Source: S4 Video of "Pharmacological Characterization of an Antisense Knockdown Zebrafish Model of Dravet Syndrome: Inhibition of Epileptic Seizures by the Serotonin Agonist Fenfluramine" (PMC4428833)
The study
The authors inject zebrafish embryos with a morpholino against scn1Lab, the zebrafish counterpart of the human sodium channel gene SCN1A, and study the larvae by behavioural tracking, close-up video, brain electrical recordings and drug tests.

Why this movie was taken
Scn1Lab knockdown larvae do not inflate their swim bladders, which could itself alter movement. As a comparison, larvae injected with a control morpholino were kept from reaching air, so their swim bladders stayed uninflated. This is one such control larva, 6 days post fertilization, with no scn1Lab knockdown. It is alone in a glass well (inner diameter 7 mm, depth 2 mm) of embryo medium at 28°C, filmed through a stereomicroscope. Single greyscale view, no fluorescent marker. According to the methods, recordings last 20 s with one frame every 200 ms (10 ms exposure); no clock or scale bar is visible in the supplied frames.

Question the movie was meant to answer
How does a control larva with an uninflated swim bladder hold its body and move, if it moves, during the recording?

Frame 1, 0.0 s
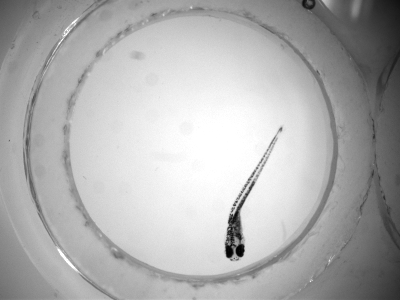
This 6-day-old zebrafish larva has working brain and spinal circuits but lacks the gas float that normally supports it. Larvae usually gulp air at the surface at around 4 to 5 days and fill the swim bladder through the pneumatic duct. Without that gas the body is denser than water, and posture depends more on inner-ear balance reflexes, the fins and contact with the floor. Larvae of this age typically swim in short bouts: brainstem neurons recruit spinal circuits that contract left and right trunk muscle alternately, with rests between. Because scn1Lab is not knocked down here, the movie tests what an empty swim bladder alone does to posture and movement.

The larva lies with its head near the well wall, and its trunk bends by roughly 30° behind the head while the tail stays straight. It appears partly rolled: the belly shows on one side of the back, and both the dorsal and ventral melanophore stripes run in view along the tail. That tilt fits lost buoyancy, with the larva probably leaning on the floor. No gas-filled bladder stands out, though pigment could hide one. The bend could be a resting posture or a moment within a turn; one frame cannot tell, and later frames should.

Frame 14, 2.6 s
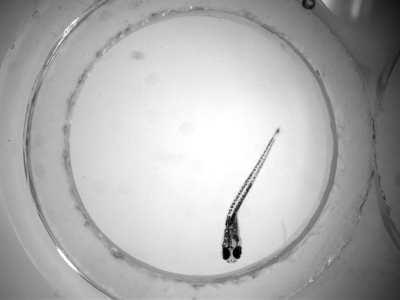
The larva keeps tipping slowly onto its side and is brought part of the way back by quick movements. At 0.6, 1.4 and 2.4 s its dorsal and ventral melanophore stripes draw together within 200 ms, by up to a third, then part gradually over the next 0.4–0.8 s. The slow phase is probably a passive fall of a body without gas, and the fast phase an active correction. At 2.4 s the rear tail curves toward the lowered flank and a faint projection, probably a pectoral fin, extends from the raised one. That pairing resembles slow swimming, in which the fin opposite the tail bend opens (PMC3281131), so swim and fin circuits probably make the push. Vestibular signals could trigger it, but so could an ordinary bout rhythm.

The bend behind the head stays near 30° throughout, too long for a routine turn. The tail is deflected toward the raised side, as in the vestibular bend reflex of other larvae, which persists while a larva with a deflated bladder stays tilted (PMC10006170). A fixed curvature is the alternative. Net drift is only about 0.1 mm, mostly sideways, and no full righting occurs.

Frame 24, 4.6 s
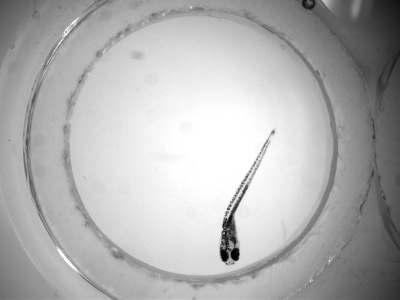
The larva repeats its cycle of slow tipping and quick partial righting twice, now with a clear swim bout. At 3.2 s the rear tail curves toward the lowered flank while a pectoral fin projects faintly from the raised side, and the melanophore stripes draw together. At 4.2 s the rear tail curves the other way and blurs within the 10 ms exposure, while the trunk stays comparatively sharp. Spinal circuits can therefore still drive fast tail contractions without bladder gas. Tail-weighted, low-amplitude beating resembles slow or routine swimming in larvae this age more than an escape, which typically starts with a large whole-body bend; samples 200 ms apart could miss part of it.

The bout carries the body less than 0.1 mm forward. Low drive is a likely reason, and floor contact may add drag. Its partial righting lasts through 4.4 s, longer than after the weaker movements, but by 4.6 s the tail is straight and the roll is returning. The bend behind the head hardly changes, so tonic muscle activity and fixed curvature both remain possible.

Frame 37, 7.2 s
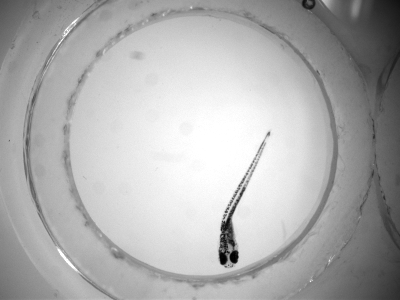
The larva goes on rocking, with three more quick corrections at 5.2, 6.2 and 7.0 s, each followed by a slow fall back into the roll. At 5.2 and 6.2 s the melanophore stripes draw together by about a quarter to a third while the tail stays nearly straight; at 7.0 s the correction is smaller and the rear tail curves by about 8° toward the lowered flank. A visible tail stroke is therefore not needed in every sampled correction, and pectoral fins or contractions between samples could supply the push.

The larger corrections nudge the head about 0.05 mm toward the wall, and the following fall carries it back and sideways. The net creep of about 0.1 mm thus comes from the larva's own movements and tipping more than from a steady current. Head and tail also turn together by about 2–3°.

The bend behind the head survives every correction and has lasted 7 s, which makes a fixed curvature more plausible, but steady one-sided muscle tone is not excluded.

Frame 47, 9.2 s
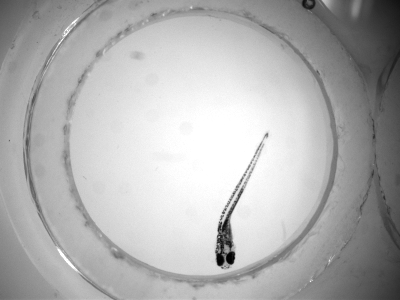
The larva makes two more weak swim bouts, 1 s apart, and each again rolls it briefly toward upright before it tips back. The rear tail curves at 7.8 s, and the tail tip blurs with a slight curve at 8.8 s, while head and trunk stay sharp. Spinal circuits are therefore driving mainly the rear tail muscle, as in the earlier weak bouts.

In both bouts the dorsal and ventral melanophore stripes draw closer together; by 8.2 s and again by 9.2 s they have separated and the flank shows more. Before the second bout the larva goes untouched by any seen correction for 0.8 s and reaches one of its deepest tilts. The roll thus keeps growing until the next movement, as expected of a body that cannot balance passively. Tail thrust alone could rock it back, with or without a vestibular command.

Net travel is only about 0.1 mm, mostly sideways. The bend persists throughout; because the larva is rolled, some of it could be dorsoventral curvature seen obliquely.

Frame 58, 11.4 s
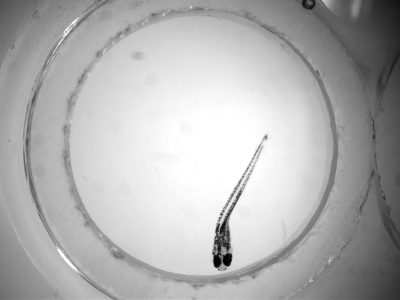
The larva keeps making small, incomplete righting movements, now with little help from the tail. The melanophore stripes draw closer at 9.6, 10.4 and 11.0 s, then separate again at 10.0, 10.6 and 11.4 s, so the body rocks toward upright and tips back about three times. The tail stays nearly straight apart from a slight curve at 10.4 s, so strong tail thrust is not needed for this rocking.

A faint projection, probably an extended pectoral fin, stands out beside the trunk at 11.0 s and perhaps at 10.4 s. Pectoral fin strokes, possibly driven by vestibular signals, could therefore provide the righting push, although weak tail or trunk contractions between samples could contribute.

Most of the head's sideways shift of about 0.1 mm occurs as the larva tips back, supporting the earlier idea that tipping contributes to the creep. Each correction is lost within a few hundred milliseconds, consistent with poor roll stability without bladder gas. The bend behind the head persists.

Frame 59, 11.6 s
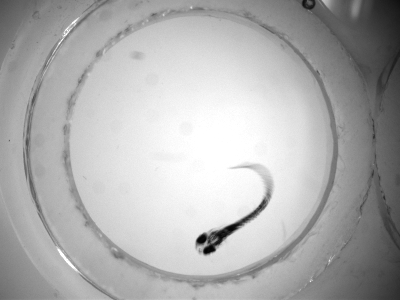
The larva now makes a forceful whole-body turn away from the wall, far larger than its earlier tail-weighted bouts. Within 200 ms its head swings about 55° and shifts roughly 0.6 mm, while the body curls into a C spanning nearly 150°. The rear tail smears even within the 10 ms exposure, so strong one-sided trunk and tail contraction remains possible without swim bladder gas.

The size resembles a C-start, the escape in which hindbrain reticulospinal neurons such as the Mauthner cell excite trunk motor circuits on one side. A large spontaneous turn is equally possible: no stimulus is visible, though touching the wall could be one, and one frame cannot show whether the tail is curling or recoiling.

The tail melanophore stripes merge, suggesting a roll toward upright, although blur contributes. The resting bend behind the head has almost vanished, and the tail curves the opposite way. This weakens my earlier leaning toward fixed lateral curvature; tonic muscle activity or dorsoventral curvature seen obliquely fits better.

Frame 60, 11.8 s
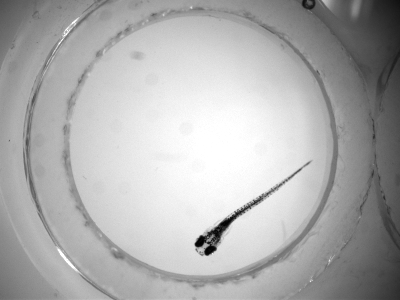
The larva ends the large turn and now rests with its back up, so it can right itself without swim bladder gas. Within 200 ms the tail uncurls and lies straight and sharp. Both eyes now look nearly symmetric and the dorsal melanophores run along the midline with pigment on either side, confirming that the earlier merging was not just blur.

The head rotates back about 15° and shifts less than 0.1 mm, so uncurling reorients the body with little thrust. After a C-start, larvae usually beat the tail and shoot forward; their near absence here favours a spontaneous turn or righting movement, although beats between samples could be missed.

Pectoral fins show faintly beside the trunk on both sides and may steady the body, while inner-ear signals probably guide the roll. A smaller bend of about 15° remains behind the head, toward the same side as the resting bend. Seen from above, it must be partly lateral, so obliquely seen dorsoventral curvature alone cannot explain it.

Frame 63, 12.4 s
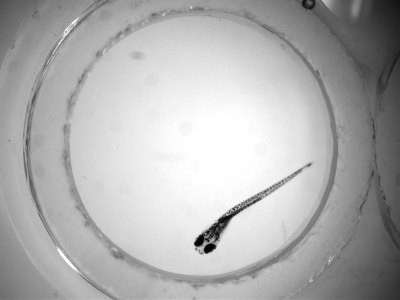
The larva cannot keep the upright posture it gained and tips back into a partial roll, with no tail beat seen. The fall is fastest in the first 200 ms, when one flank of the tail begins to show while the head still looks nearly upright. It then continues more slowly: the head tilts slightly by 12.2 s, and the tail's melanophore stripes part clearly only at 12.4 s. This loss after strong righting supports poor passive roll stability without bladder gas.

The pectoral fins fade from view as the larva rolls; they may have folded, removing support, or simply be hidden.

The bend behind the head deepens from about 15° to 20° as the roll returns, again toward the rising flank. Part may be dorsoventral curvature seen obliquely. It also fits the vestibular bend reflex, which rights other larvae by shifting weight relative to the buoyant bladder; larvae with deflated bladders keep bending but mostly fail to recover (PMC10006170). Such a reflex could hold this bend without righting this larva.

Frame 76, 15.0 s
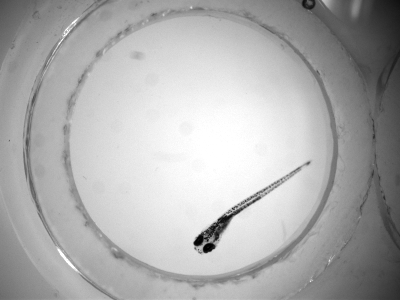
The larva's fall ends by about 12.6 s, and it then rests in a partial roll, broken by one faint movement. The tail's melanophore stripes stay equally far apart until 14.0 s. At 14.2 s they draw together slightly, the head shifts a little and the rear tail curves by a few degrees; by 14.4 s the larva has tipped past its earlier rest and stays there. This looks like a much weaker version of the corrections before the large turn, one that leaves the larva slightly more tilted. It may have moved the body off a small support on the floor, or reduced fin or trunk tone afterward could have let it settle.

The long still stretches contrast with the rocking about once per second before the turn. Spinal swim circuits are probably mostly quiet, although brief activity between samples could be missed.

The bend behind the head eases by a few degrees while the tail's roll deepens. Obliquely viewed dorsoventral curvature should have looked stronger, so a lateral component fits better, probably including some muscle tone.

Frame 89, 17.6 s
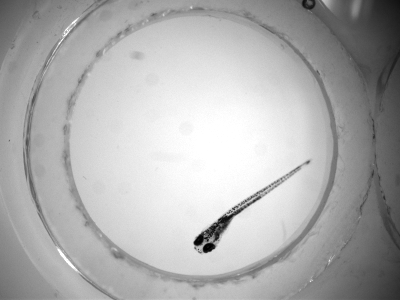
The larva stays at rest in its partial roll, and the settling has nearly stopped. A very small rocking at 16.2 s shifts the head by about 0.02 mm and leaves the roll a trace deeper; otherwise the snout and tail tip hold their places. The heavy body has probably reached a stable lean on the floor, where holding position needs little muscle work.

The larva is now less tilted than during most of its earlier rocking: the spacing of its tail melanophore stripes matches the most upright moments of that phase. A shallower, steadier lean might give less reason to correct, but a pause in ordinary bout activity would look the same. Stillness alone does not indicate an impairment.

The near absence of drift weakens steady water currents as the cause of the earlier creep and favours swimming movements and tipping. The bend behind the head is slightly smaller than at the start of this rest, as slowly falling muscle tone would allow, but a fixed part may remain. The larva can right itself, as the large turn showed, but makes no large attempt now.

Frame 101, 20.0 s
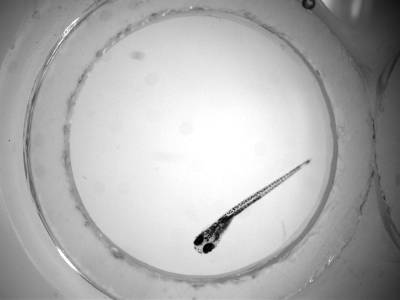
The larva makes one last small movement, then lies still to the end of the recording. At 17.8 s a pectoral fin extends faintly from its raised flank and the head and trunk rock slightly, returning by 18.0 s; the tail stays straight. Its fin motor circuits are therefore still active, but the stroke does not right the body. From 18.2 s its roll, snout and tail tip hold steady, which supports a stable lean on the floor.

Over 20 s this control larva tipped and partly corrected itself about once per second, made one forceful turn, stood upright for a moment, and then settled into a shallower lean with only faint twitches. An empty swim bladder therefore leaves strong trunk contraction and righting possible, but probably makes upright posture hard to keep. The later stillness could reflect a stable lean, the extra weight or just normal rest; one larva, without an inflated sibling alongside, cannot decide. The bend has eased by several degrees since the fall, so it is not wholly rigid, although part could be body shape.

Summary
This 6-day-old control larva has working spinal swim circuits but no swim bladder gas, so its body is probably denser than water and unstable in roll. From 0 to 11.4 s it lay partly rolled near the wall, probably leaning on the floor, with a bend of about 30° behind the head. It was not resting: it tipped slowly and was brought partly back toward upright 13 times, every 0.6–1.0 s (0.6 to 11.0 s). Many of these corrections came with weak rear-tail strokes (2.4, 3.2, 4.2, 7.0, 7.8, 8.8 and 10.4 s), and a pectoral fin showed on the raised side in some (2.4, 3.2 and 11.0 s). They moved it only about 0.4 mm in all.

At 11.6 s strong trunk and tail contraction curled it into a C and swung its head about 55°, and at 11.8 s it was back-up with both pectoral fins faintly visible. It tipped back over about 0.8 s, then lay nearly still in a shallower roll to 20.0 s, with only faint movements at 14.2, 16.2 and 17.8 s. The large turn showed that it could right itself, but it did not stay upright.

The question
The movie answers this largely for one larva. It holds a partial roll with a bend behind the head. Before 11.4 s it moves about once per second, in small rolling corrections that are lost within a few hundred milliseconds. It turns forcefully once (11.6 s), reaches upright at 11.8 s, falls back, and is then mostly still.

Strong movement therefore remains possible without bladder gas. Two companion movies of the study help. A 6-day control with a gas-filled bladder swims around the whole well, back up in the frames examined, with bouts roughly every 0.8 s. A 5-day control without gas lies straight and mostly back up, with both fins out, barely travels, and shows a similar slow tipping with quick correction every 1–2 s. Poor roll stability thus fits missing gas, while the strong bend and lasting tilt are not shared by both larvae without gas. Single larvae cannot prove the cause. Sampling every 200 ms could miss brief bouts, and floor contact is not visible from above.

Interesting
1. The corrections come about as often as the swim bouts of the inflated control. Each could be a vestibular response to growing roll, or an ordinary swim bout that happens to right the body but gains little distance. Confidence is moderate for the rhythm and low for its cause. High-speed filming with the larva held at fixed tilts, or after inner-ear lesions, could separate these.

2. The bend points toward the raised side, nearly vanishes in the turn, returns with the roll, and then eases by several degrees while the larva stays tilted. A vestibular bend reflex in other larvae also points to the raised side, persists when the bladder is deflated, and relaxes partly during a held tilt (PMC10006170). I am fairly sure of the association but unsure of the cause, since body shape could contribute. Simultaneous side views, anaesthesia and inner-ear lesions could test it.

3. The large turn comes 0.6 s after a correction, at a roll no deeper than in earlier cycles, so growing roll error does not obviously explain it; closeness to the wall or chance could. The larva then returns to a roll on the same side, but shallower, and the rhythm nearly stops. Confidence is low, since only one turn was seen. Filming many larvae, with and without gas, could test whether a shallow lean quiets the corrections.

